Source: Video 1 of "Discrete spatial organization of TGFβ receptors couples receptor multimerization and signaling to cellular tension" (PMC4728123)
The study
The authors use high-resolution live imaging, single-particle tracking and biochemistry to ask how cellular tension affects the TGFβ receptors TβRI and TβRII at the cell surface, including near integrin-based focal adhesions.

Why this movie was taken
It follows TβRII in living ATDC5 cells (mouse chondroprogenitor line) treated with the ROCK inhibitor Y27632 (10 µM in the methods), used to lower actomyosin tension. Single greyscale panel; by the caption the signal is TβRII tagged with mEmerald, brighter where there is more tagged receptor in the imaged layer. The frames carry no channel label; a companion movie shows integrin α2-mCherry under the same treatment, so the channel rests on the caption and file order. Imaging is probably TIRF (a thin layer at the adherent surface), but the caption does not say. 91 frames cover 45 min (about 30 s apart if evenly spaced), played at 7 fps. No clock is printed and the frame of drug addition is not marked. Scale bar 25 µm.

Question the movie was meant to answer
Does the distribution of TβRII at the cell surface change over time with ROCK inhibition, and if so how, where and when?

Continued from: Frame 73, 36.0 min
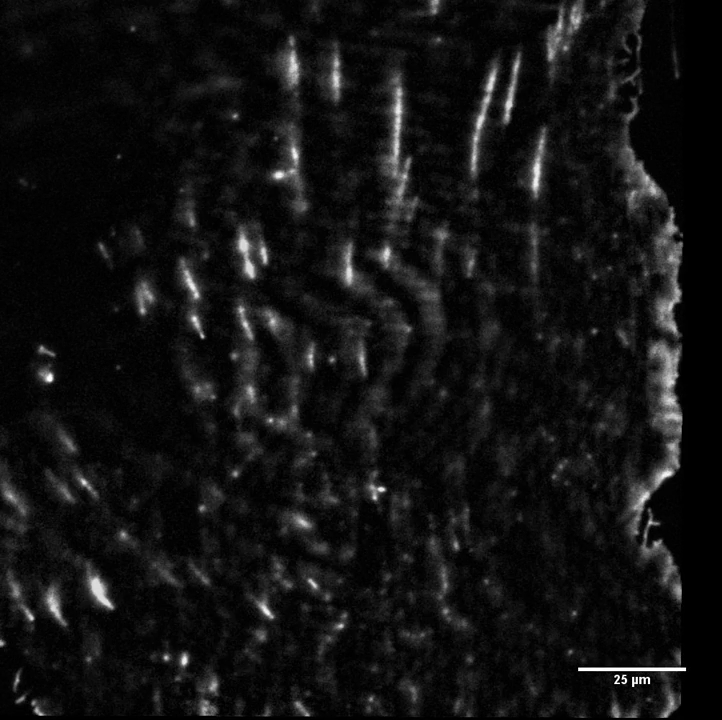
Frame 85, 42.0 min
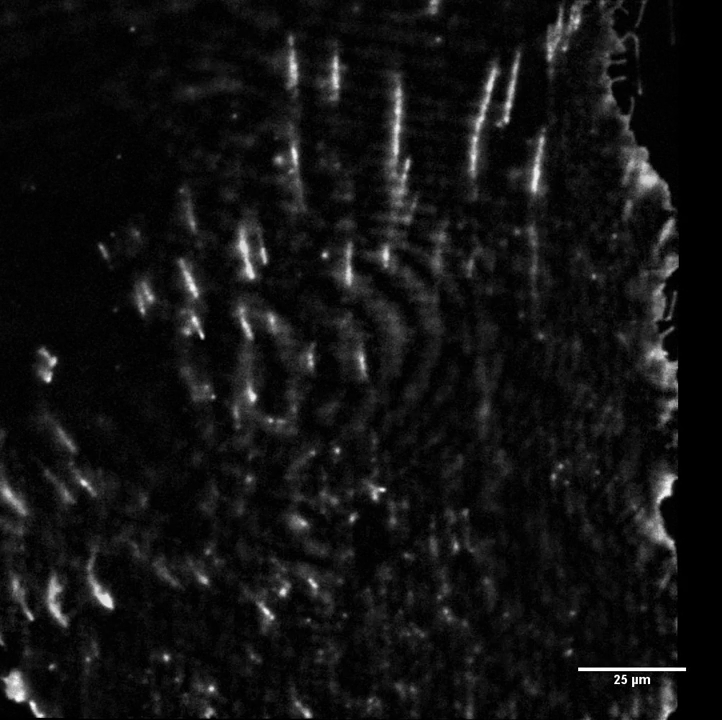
The upper cell's leading front is cycling between tearing back and refilling, probably because branched actin still pushes membrane out faster than weakened adhesion sites can hold it. Its side lobe opens a small cleft at 37-38 min that widens by 40 min into a gap several µm across, crossed by branched threads, probably retraction fibres. The gap partly refills by 42 min, perhaps because those threads serve as attached tracks. The lower notch refills by 37 min, covering its thread, and its edge lies about 4 µm further out by 42 min. The top corner instead withdraws about 5 µm, leaving threads behind.

The side lobe's broad TβRII rim breaks up after 38 min, consistent with ruffles flattening or retracting, though part may leave the field.

In the lower cell, the patch that had thickened becomes a thin, curved streak with a bright foot, so that thickening was transient. Integrin α2 curves along with it in the companion recording from about 40 min, so the adhesion itself is bending, not just the membrane over it. The upper cell's long TβRII streaks remain in place, on adhesions with about half their starting integrin α2, while its edge turns over within minutes.

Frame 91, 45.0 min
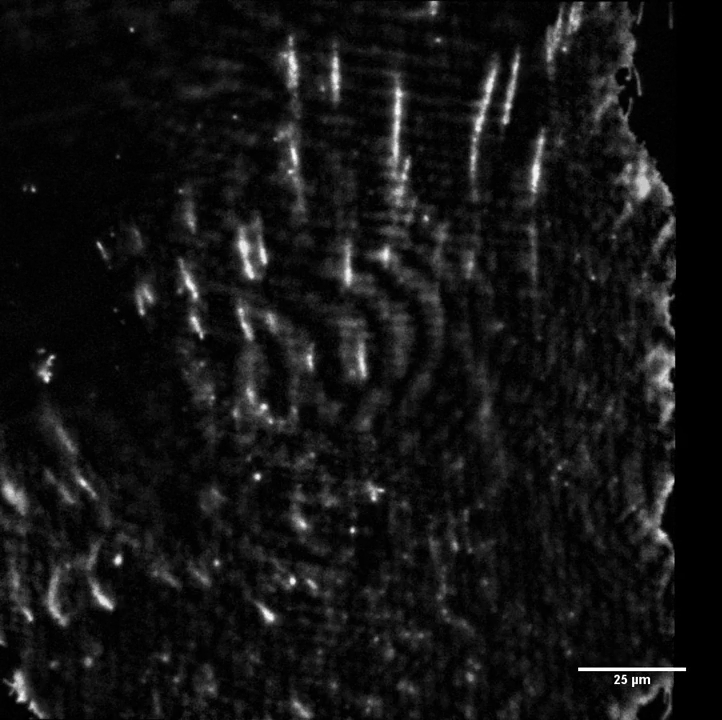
The upper cell ends the recording still replacing lost edge, probably because actin-driven protrusion outpaces weakened contraction even where adhesion recently failed. From about 43 min, lamella at the top corner refills the earlier withdrawal, advancing roughly 4-5 µm and leaving a small hole where it spreads among threads. The side-lobe gap largely closes over its threads, and the deep lower notch is nearly filled by 45 min, though the front's outer limit remains cropped.

In the lower cell, two neighbouring TβRII streaks now bow into arcs, and both arcs contain strong integrin α2 in the companion recording. These adhesions have changed shape, perhaps because they no longer bear straight, aligned pull. A small spot leaves the foot of one long upper-cell streak and reaches its neighbour, a few µm away, by about 44 min; it is probably a vesicle.

The long streaks still hold their places, but not their first arrangement: TβRII now runs as a single narrow line along each core, where integrin α2 is about half as bright as at the start. Over 45 min, then, receptor moved from adhesion borders into their cores, left most small adhesions and marked the moving edge, without wholesale dispersal. Without an untreated baseline or a marked drug time, how much is due to Y27632 stays open.

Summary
These ATDC5 cells hold TβRII-mEmerald (channel by caption) at ruffled edges and in long streaks. A companion recording of the same cells shows integrin α2 in those streaks, so they are adhesions. At 0 min TβRII in many of the upper cell's largest adhesions forms two rails beside the integrin-dense core. By about 2.5–4.5 min the rails merge, and receptor then stays in a single narrow line along each core. Integrin α2 at these cores falls by about 40% by 12 min and half by 45 min. It strengthens at the advancing rim over the first 20 min, so bleaching alone is an unlikely cause.

ROCK normally sustains the myosin II pull that loads adhesions and holds margins concave. With that pull presumably reduced, actin-driven protrusion probably won at the edge. The upper cell's free side first withdrew about 7–10 µm near its top, by 4.5 min, then ruffled and spread. It closed the gap to its neighbour by about 13 min, gained area fastest from 12 to 17.5 min and merged its lobes by 20 min. Its margin ended roughly 20–45 µm further out, about 11–14 µm at the top corner; where the front meets the field limit, from about 33 min, this is a minimum. New lamella carried TβRII at its rim and diffusely, with only short or spot-like adhesions.

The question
Yes, TβRII distribution changes, in three ways. First, within about 5 min it shifts from the borders into the cores of large adhesions. Second, it leaves small adhesions: streak area roughly halves by 12 min in the upper cell's inner group and falls about 40% in the lower cell, and the lower tip's streaks largely vanish from 20 to 30 min together with integrin α2. Third, it marks the spreading margin from about 6–9 min. The upper cell's longest streaks keep their place and length, so there is no wholesale dispersal. This fits other cells, where Y27632 drives protrusion and dissolves adhesions to small remnants (PMC4766498). The movie cannot prove that ROCK inhibition is the cause: drug time and an untreated control are missing. The companion's caption puts integrin disassembly within 15 min of adding drug, so recording probably begins near addition. Changing contact with the glass, focus or display scaling could alter brightness.

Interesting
1. TβRII enters adhesion cores as integrin α2 there begins to dim, and it remains when integrin is half gone. Loosened packing or lost exclusion by tensed actin could explain this. The rearrangement is clear, the mechanism open. Image TβRII with paxillin and actin, add traction-force microscopy, then wash out the drug.

2. Adhesions differ in survival: the long upper ones persist while many smaller ones vanish, and a young one behind the side lobe loses much of its TβRII by 25.5 min, before its integrin α2 falls at 26–30 min. Age, size or residual myosin activity could matter. Compare blebbistatin, and use FRAP to separate stable receptor from continual exchange.

3. Straight adhesions in the lower cell become arcs by 45 min, integrin α2 included. Their load may have lost its direction; this is tentative. Follow actin bundles at the arcs and measure traction there.

